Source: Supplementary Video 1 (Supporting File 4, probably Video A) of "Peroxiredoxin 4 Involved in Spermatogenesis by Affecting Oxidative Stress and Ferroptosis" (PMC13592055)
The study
The authors compare wild-type male mice with males lacking Prdx4, an antioxidant enzyme of the endoplasmic reticulum whose gene is on the X chromosome. They look at testes and sperm at several ages, and in adults (9 weeks) after testicular heat stress (43°C water bath, 15 min a day for 3 days; controls 25°C).

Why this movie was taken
It is one of four recordings for sperm assessment, one per group: wild-type control (A), wild-type heat stress (B), knockout control (C), knockout heat stress (D). By file order this is probably A, wild-type control, but no label in the frames confirms it. The cauda epididymis was minced in HTF medium at 37°C for 5 min to release sperm, which were filmed with a computer-assisted sperm analysis (CASA) system. Single greyscale panel, no fluorescent marker described. Small red marks appear on some sperm heads and other objects; they are probably a software overlay, but the paper does not explain them. Frame interval and scale are not given.

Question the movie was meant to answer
How many sperm are there in this group, what fraction moves, and how do they move?

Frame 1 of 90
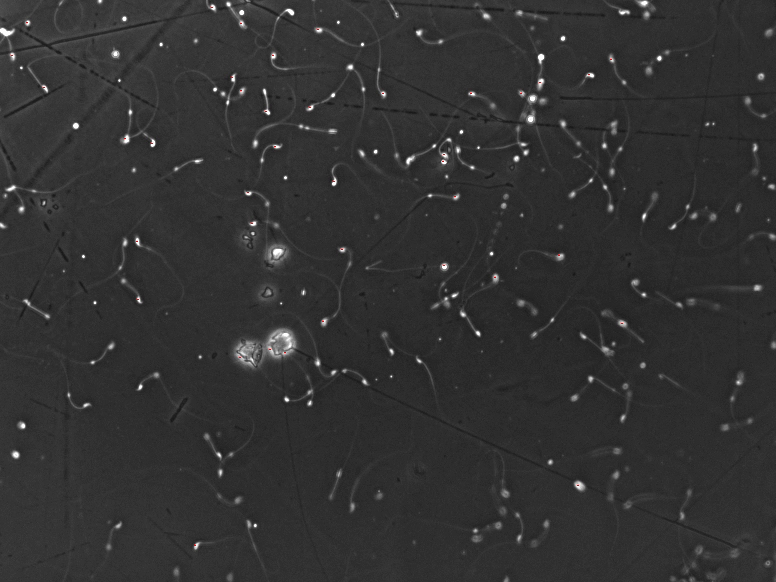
These are mouse sperm just released from the cauda epididymis, the store where they are held mature but nearly quiescent. Each has a hooked head carrying compact DNA, a midpiece wrapped in mitochondria, and a long, thin principal piece. In general, bicarbonate and calcium in a medium such as HTF raise cAMP, and dynein motors, fuelled by ATP from glycolysis and mitochondria, then bend the flagellum. Sperm membranes are rich in easily oxidised lipids, so losing Prdx4 or heating the testis could plausibly lower sperm number or impair swimming. This recording, probably the unheated wild type, would set the baseline.

The suspension holds many largely separate sperm, with a few crossing or clustered. Many carry a bright swelling where the thick midpiece meets the thinner tail, most likely a retained cytoplasmic droplet, the remnant of spermatid cytoplasm that mouse sperm often still carry in the cauda. Some tails bend sharply near that point, while others curve smoothly. The small free round bodies may be shed droplets, and the larger granular bodies are probably other cells or tissue fragments from mincing. Curved tails could be beating or simply resting in that shape, so a single frame cannot tell which sperm are motile.

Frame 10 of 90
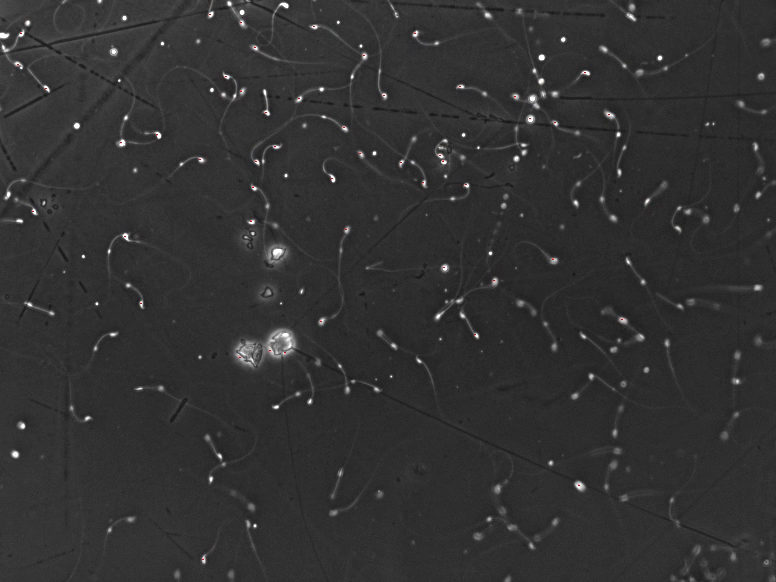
Many of these sperm are beating: dynein motors on opposite sides of the axoneme are taking turns, so the flagellum bends one way and then the other. Near the centre, one sperm's midpiece goes from nearly straight to a strong curve and back in about six frames, then starts to curve again, and its head swings with each bend. Its net advance per cycle is small compared with that swing. Several others, including some in the upper part of the field, also change curvature and creep forward. Free round bodies and granular cells stay put, so the medium is not carrying them.

Other sperm keep their pose, including some with fixed angled tails, and are either immotile or stuck to the glass. Some of the sharp bends noted earlier now straighten, so they were beat phases rather than fixed deformities. This mixture fits a normal cauda sample, but nine frames are too few to give a motile fraction or to separate progressive swimming from beating in place.

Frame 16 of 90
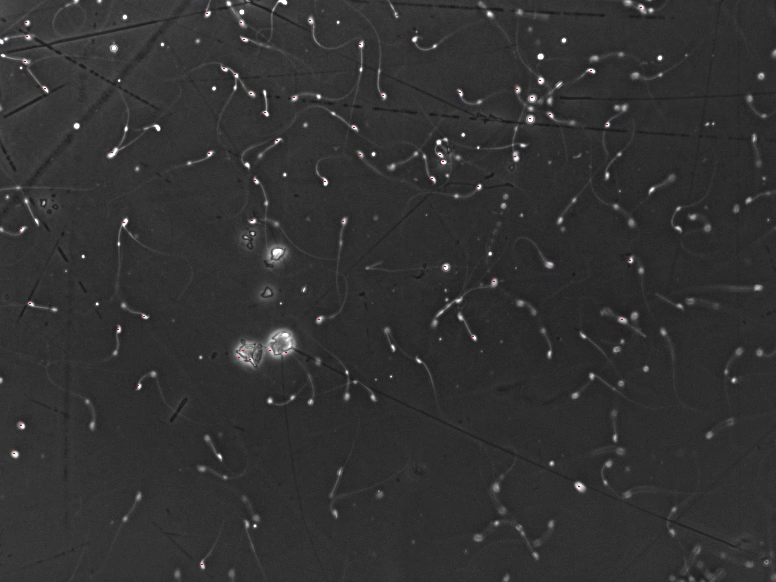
Several sperm are turning their beat into slow forward swimming. In the upper left-centre of the field, one sperm's midpiece bends one way, reverses by about the third frame, and is back near its starting curve by the sixth. Its head and its midpiece-tail junction have both advanced by roughly a third of a midpiece length, so the whole cell has moved, not just swung its head. A neighbour facing the other way completes a similar cycle in about the same time but gains less ground. Bends driven along the flagellum push against viscous fluid, and advance depends on the beat's shape as well as its rate. The similar periods suggest that these cells have comparable dynein activity and ATP supply, although six samples per cycle time it only coarsely.

Just beyond the granular cells, one sperm holds its pose while its neighbours beat: one advances its head by about half a midpiece and another swings its midpiece out and back. Some sperm at the far edge also hold still. Cells moving in different directions among unmoving round bodies argue against drift. Thus motility is mixed even among close neighbours, but its fraction is still uncounted.

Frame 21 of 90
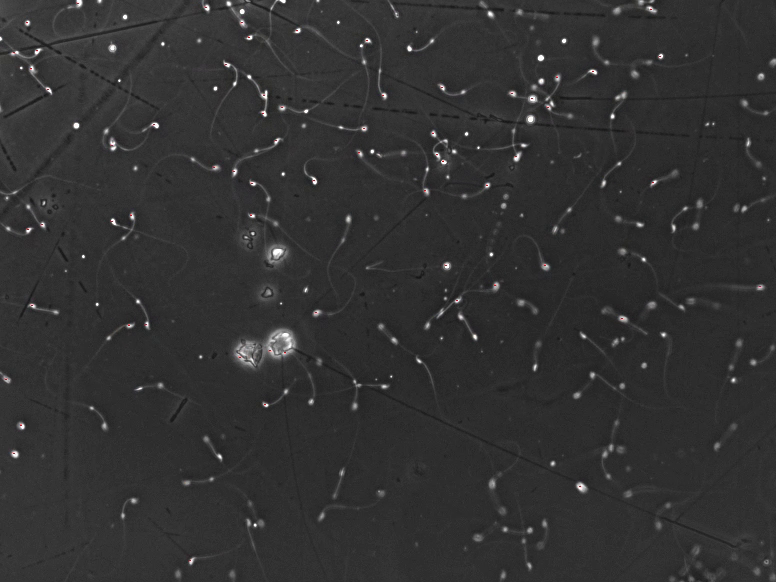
The motile sperm keep beating at a steady rhythm and slowly gain ground, so dynein and its ATP supply are probably sustaining cycle after cycle. Just above the centre, one sperm's head swings to one side by about the third frame, then returns near its original line by the fifth. It ends roughly a third of a midpiece length farther forward. A sperm to its right, heading elsewhere, also swings both ways and advances by a similar amount. These periods and step sizes resemble those measured before, suggesting stable activation rather than a rise or decline.

Nearby, one sperm keeps a hairpin tail almost unchanged while another stays straight and still. Sharing the same medium, they probably differ in cell condition or adhesion, which the frames cannot separate.

By the granular cells, one sperm still holds its pose while one swings its head and another shifts forward, so motile and still cells remain side by side there too.

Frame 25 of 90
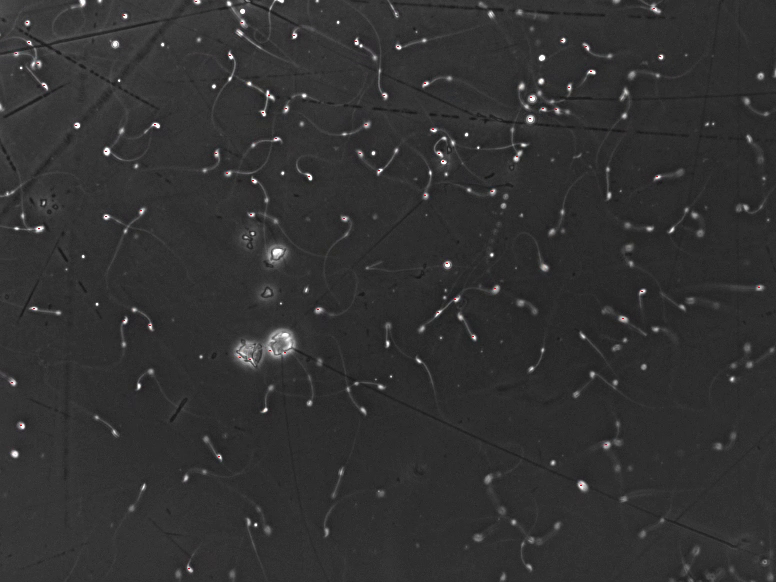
These sperm differ in how well they turn a similar beat into progress. Near the top, right of centre, one sperm flips its midpiece from one curve to the opposite, and both its head and its midpiece-tail junction end about half a midpiece length ahead. That exceeds the earlier steps, although it spans only half a beat. Below it, another sperm swings out and back in about four frames but gains only about a fifth of a midpiece. Bend amplitude and symmetry, or drag from the nearby glass, could explain the gap without any difference in ATP supply.

Right of centre, a blurred sperm head sharpens as it moves, so it is probably swimming or rolling in depth. Flat tracking would underestimate such motion and may miss out-of-focus cells.

Around the free round bodies, several sperm swing their heads without displacing them. A nearby sperm with a hooked tail holds its shape, so the part in view is not beating; four frames are too few to tell a stuck cell from one that creeps slowly.

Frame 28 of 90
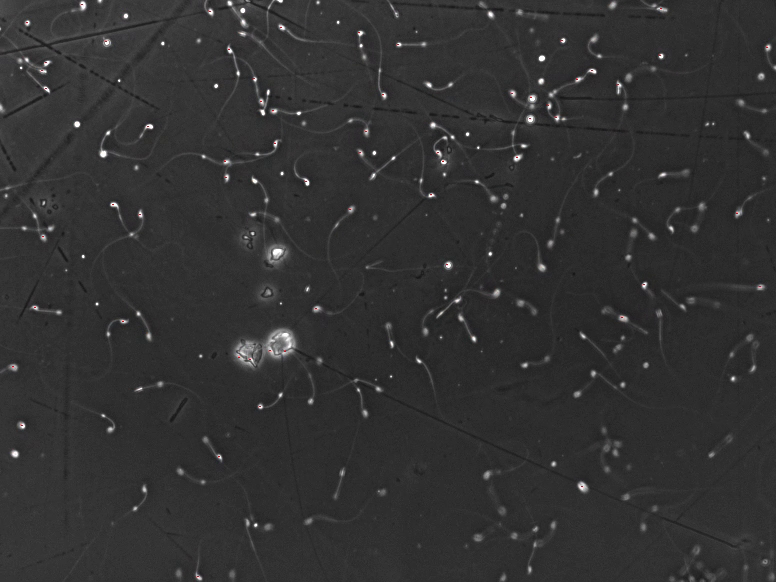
Within this short stretch of a beat, the motile sperm move their heads unevenly, because a bending midpiece swings the head sideways and a straightening one pushes it ahead. Right of centre, one sperm keeps its head almost in place for two frames while its midpiece stays curved. The midpiece then straightens in the last frame, and the head moves forward by roughly half a midpiece length. Its neighbour's head swings widely aside, slows, and starts back, with little net advance. Probably dynein activity is switching between opposite sides of the axoneme, so a reversal gives a pause before the next stroke.

In the lower left, another sperm unfolds a sharp midpiece bend while its head barely moves. It may be lightly stuck, though one stroke cannot show that.

The hairpin and hook-tailed sperm hardly shift in these three frames, although the hook-tailed one has crept about two thirds of a midpiece since the first frames with its hook unchanged. A red mark comes and goes on it, and similar marks sit on unmoving granular cells, so the marks do not report motility.

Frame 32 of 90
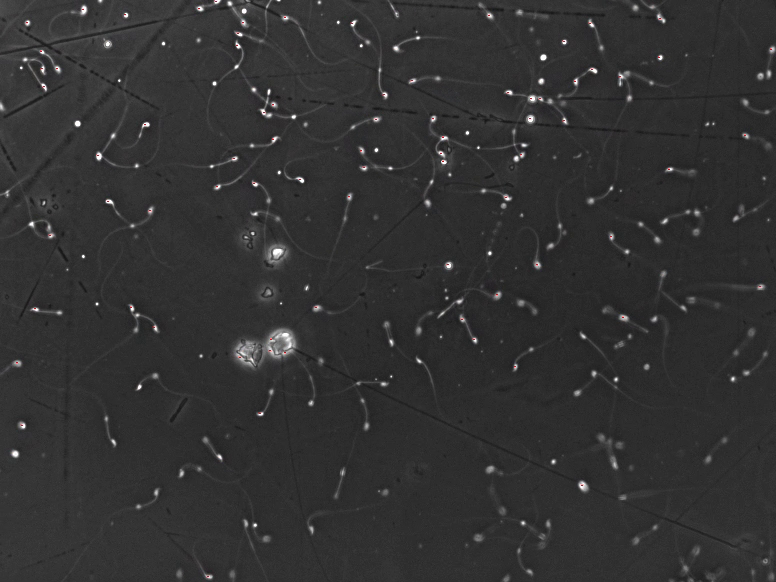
The motile sperm keep beating, and those near the centre-right of the field show how unevenly similar bends become progress. One head swings aside for two frames and back past its start by the fourth; its midpiece-tail junction meanwhile moves over half a midpiece length ahead. Near the hairpin sperm, another reverses its midpiece curve completely, but its junction mostly sweeps sideways. Dynein is bending both axonemes, so the difference probably lies in waveform or in drag or adhesion at the glass, though ATP supply cannot be excluded.

Above them, a sperm holds its head nearly in place for two frames, then surges as its midpiece straightens, repeating the earlier pause-and-stroke pattern.

Farther right, a blurred sperm sharpens along its whole midpiece as it turns, better evidence for movement in depth than the red marks.

The hook-tailed sperm keeps its shape, yet its head creeps by about a fifth of a midpiece beside an unmoving round body, bringing its travel since the start to nearly a whole midpiece. That is several times farther than a free body beside it has drifted, so faint bending of the distal tail probably drives it.

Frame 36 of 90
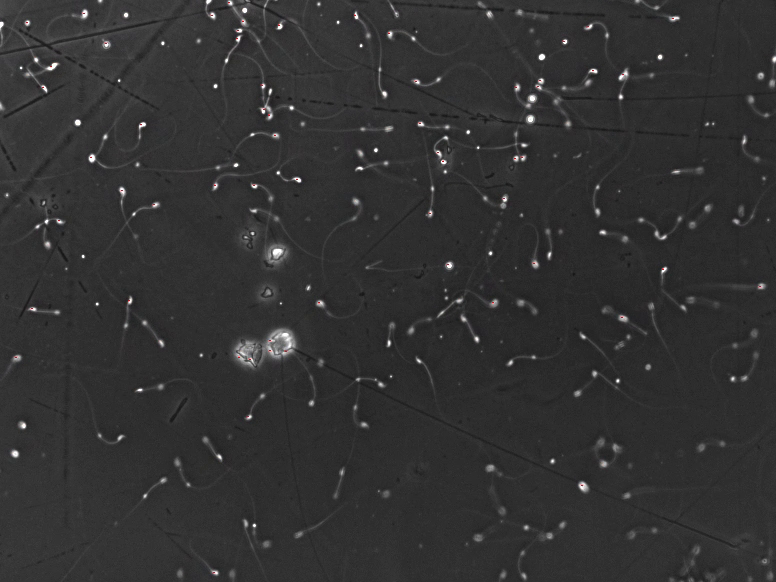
The motile sperm keep converting beats into swimming independently, even where their tails cross. Left of the granular cells, two sperm head in nearly opposite directions. One keeps its head almost in place for two frames while its midpiece stays bent, then moves it forward by about half a midpiece as the midpiece straightens, repeating the pause-and-stroke pattern. Its neighbour's midpiece swings across and its head gains about a third of a midpiece. Above them, a pair with crossing tails also advances, one by roughly half a midpiece, and neither visibly drags the other, so they are probably not stuck together.

By contrast, a sperm farther to the upper right flips its midpiece and curls its tail into a broad arc, yet its head ends almost where it began. Its dynein is clearly active, so waveform or contact with the glass may limit progress, though neither is shown. A nearly straight sperm left of the first pair and the hairpin sperm hardly change. Beating and progression therefore need separate counts.

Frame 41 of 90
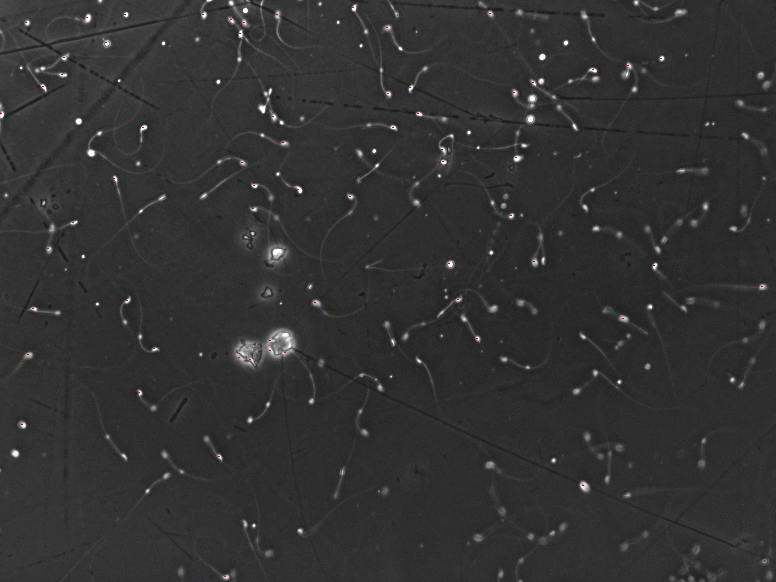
The motile sperm sustain their beat, but complete cycles show that a stroke forward is not always kept as progress. Left of the granular cells, the two oppositely directed sperm both beat. The upper one's midpiece-tail junction sweeps aside and returns within about five frames, while its head ends almost where it began. Its partner's head also swings out and back, but that cell's junction finishes roughly half a midpiece ahead. Since both sperm gained ground before, estimates from partial beats may overstate net speed, although brief adhesion of the upper head is also possible.

Just above, the crossing pair still advances. One head stays nearly in place for about three frames, then surges as its midpiece straightens, probably as dynein activity switches sides.

Farther up, two flagella leave the same bright round body: one bears a swelling about a midpiece away, the other has none. The first swings through a full bend while the body moves forward by roughly a quarter of a midpiece. Two sperm joined at their heads would look like this, and the body is not an anchor. The straight sperm at the left remains still; immotile, paired and progressive cells thus coexist.

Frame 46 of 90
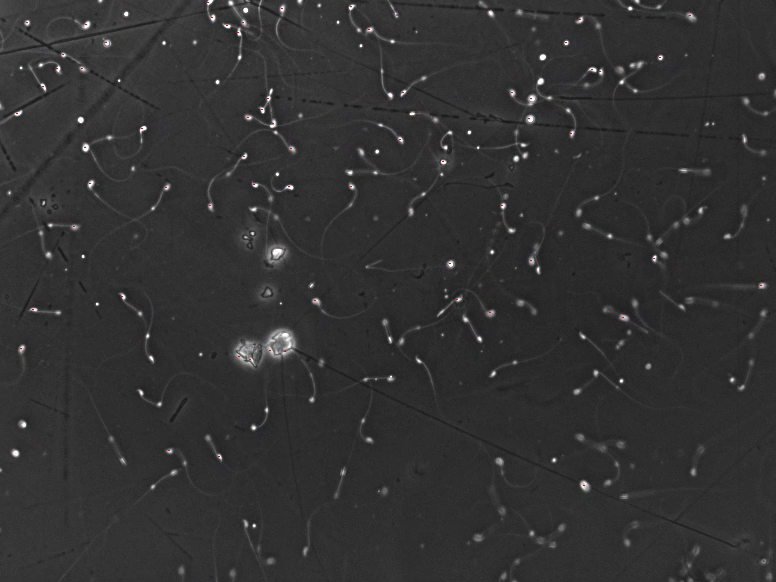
The motile sperm sustain their beat, and two sperm left of and above the granular cells, heading opposite ways with their front parts crossing, show that each flagellum keeps its own timing. Both heads hold nearly still for two to three frames. The upper one then surges as its midpiece straightens, and the lower follows a frame later, each by up to a third of a midpiece. That repeats the pause-and-stroke pattern, probably as dynein activity switches sides; the near-match in timing could be chance or fluid coupling.

To their left, the earlier crossing pair, now turned apart, differs again: one head sweeps aside and slows, while the other waits, then advances about a third of a midpiece. Near the far edge, two touching sperm arch together and reopen with almost no net gain, so they may be entangled or stuck.

The bright round body with two flagella moves on by about a third of a midpiece as the droplet-bearing flagellum beats, while a free body nearby hardly moves, so the beat is carrying it. The straight sperm remains immotile.

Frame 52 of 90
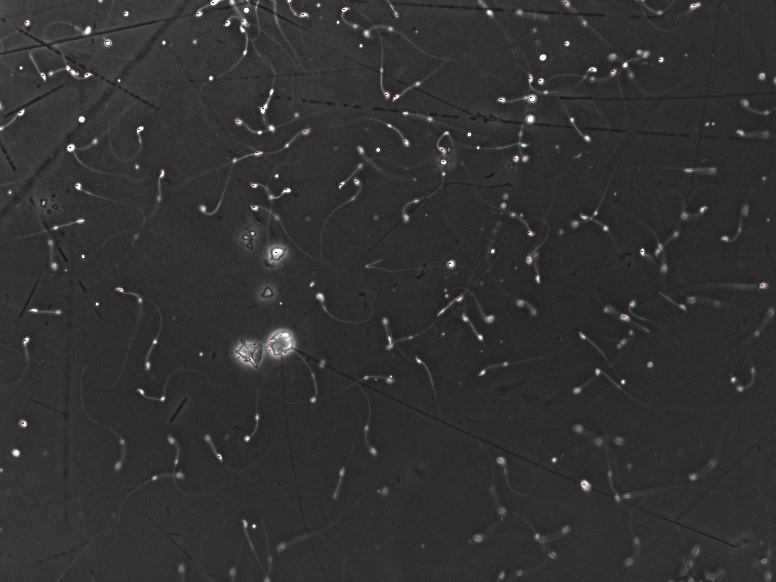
The motile sperm keep beating, and left of the granular cells near-complete beats now leave net progress. In the pair that crossed earlier and now heads apart, the right-hand sperm swings its head aside, across and partly back in six frames, and its head finishes nearly half a midpiece ahead, its midpiece-tail junction about a third. Its partner waits about two frames, then gains a similar distance the other way. Below them, the upward-heading sperm that had made no progress over a full cycle surges as its midpiece straightens, so that stall was not lasting adhesion.

The crossing pair to their right divides the stroke differently: one head advances by about half a midpiece over three frames, then holds for three while the other barely gains. Such pauses probably mark dynein activity switching sides.

Upper left, the bright round body moves about half a midpiece forward in the last three frames with both its flagella, while a free body beside it stays put. This is propulsion rather than drift, as expected if two sperm are joined at the head and at least one beats.

The straight sperm at the left remains immotile.

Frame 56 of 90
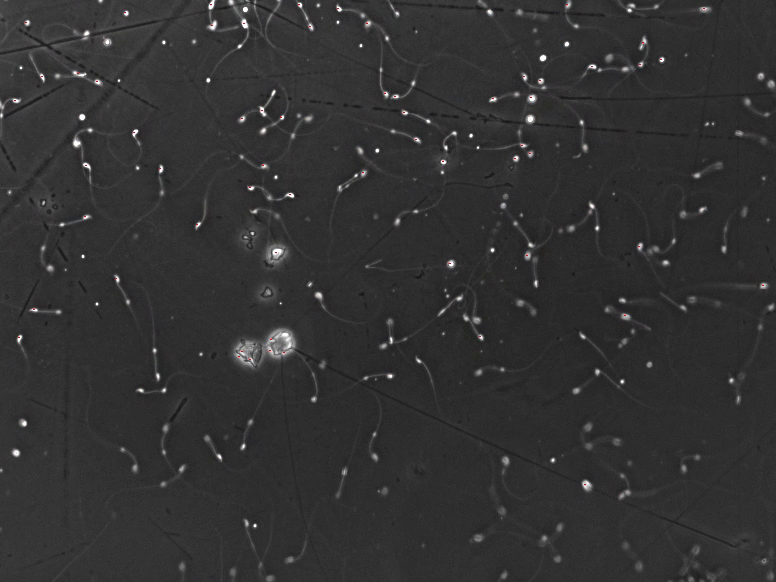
The motile sperm are still completing beats, and left of the granular cells the first, lower pair of oppositely directed sperm again keeps some ground. The upper one's head barely moves for about three frames while its midpiece-tail junction sweeps sideways. As the midpiece straightens, the head then advances about a third of a midpiece, and its partner gains similarly the other way, as expected if dynein activity keeps switching sides.

Above the granular cells, a sperm's strongly hooked front end straightens and then curves gently the other way, while its blurred head sharpens to reveal the hook. It probably rolls or changes depth as it beats. Another sperm to its left swings nearly a full cycle in four frames, yet gains only about a fifth of a midpiece.

The bright round body's outline turns irregular while the free body above stays round, and a flagellum leaves it on each side, which fits two joined heads rolling together better than a carried droplet. The straight sperm remains still.

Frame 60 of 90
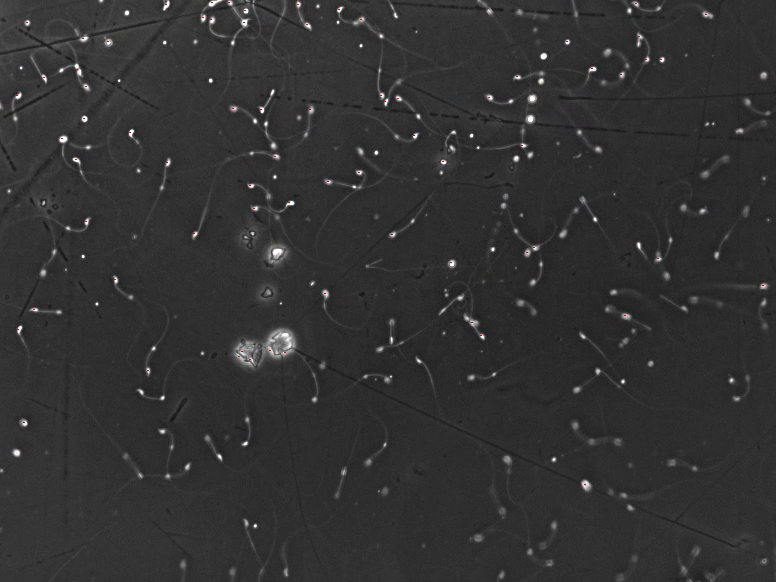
The motile sperm still complete beats, and crossing cells keep progress without being held by an immotile neighbour. Above the granular cells, one sperm swings its midpiece and gains roughly half a midpiece length, while another advances leftward by about a third. A straight sperm between them keeps its pose, so shared medium alone cannot explain its stillness; cell damage or adhesion could.

Just below, another head gains little forward ground for two frames while its midpiece stays bent, then surges as it straightens. A downward swimmer beside the granular cells waits three frames, then gains nearly half a midpiece; its upward-heading neighbour to the left swings aside first and gains about a quarter. The two belonged to separate crossing pairs before and now swim in nearly opposite directions. Their offset pauses support independent timing, probably set by dynein switching within each axoneme.

The bright body is round again and moves about half a midpiece, keeping both its flagella, while the free body stays nearly put. Its changing outline and constant pair of flagella fit two joined heads that roll as they swim.

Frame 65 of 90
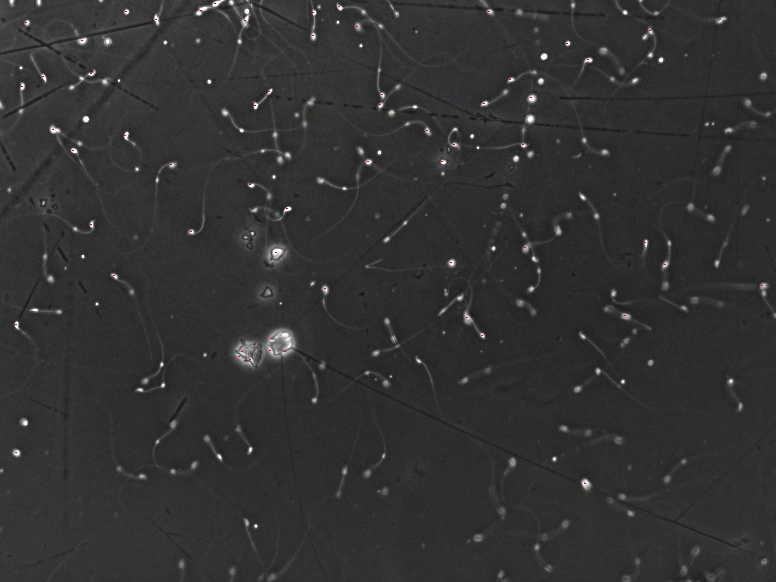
The motile sperm keep beating, and one near the left edge shows a whole cycle: its hooked midpiece straightens, bends the opposite way, and returns in about five frames. Its midpiece-tail junction ends about a third of a midpiece ahead, the same rhythm and step seen in earlier cycles, so dynein activity and ATP supply are probably still steady.

Left of the granular cells, the new oppositely directed pair builds bends without moving forward. The upper sperm's midpiece goes from nearly straight to strongly curved while its head mainly moves sideways, and its partner's head stays almost in place. Both are probably in the waiting phase of the stroke, although lasting arrest is not excluded.

Over the last three frames the bright round body stretches into two lobes and creeps forward by about two fifths of a midpiece, still with two flagella trailing from it. One head turning on edge would narrow but would carry a single flagellum, so two heads lying side by side are more likely. The straight sperm at the left remains still.

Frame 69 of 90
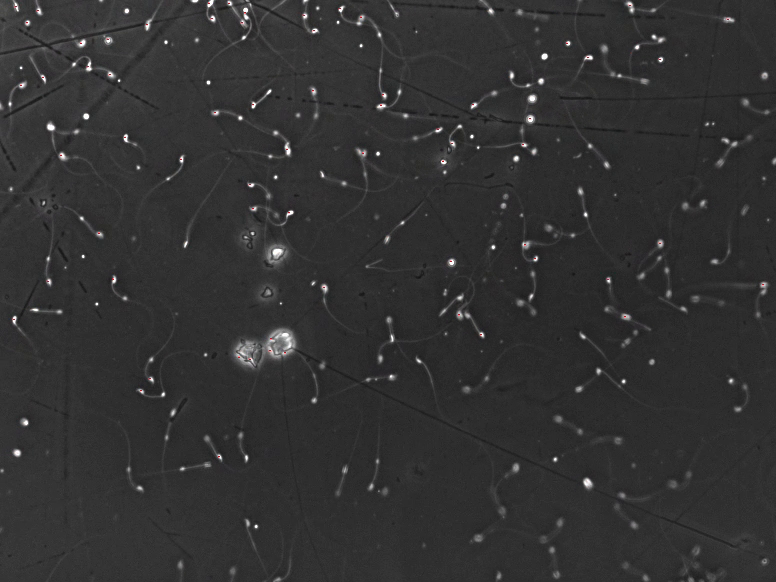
The motile sperm left of the granular cells now release the bends they had built up, as expected if dynein activity switches sides and unloads each curved midpiece. The lower member of the oppositely directed pair stays hooked for two frames, then straightens and moves its head about half a midpiece ahead, so its stillness was a wait, not arrest. Its partner straightens a frame into the interval, bends the other way, and has head and junction nearly half a midpiece ahead at the end. Farther left, another sperm surges as its hook straightens, then spends its reversed bend mostly swinging its head sideways.

In the crossing pair, one head waits about three frames before advancing while its junction sweeps across.

Two flagella still converge on the bright round body; the droplet-bearing one swings through a bend and the other changes its curve, yet the body moves by less than a quarter of a midpiece. Joined heads pulled by two flagella with separate timing would keep only part of each stroke. The straight sperm at the left remains still.

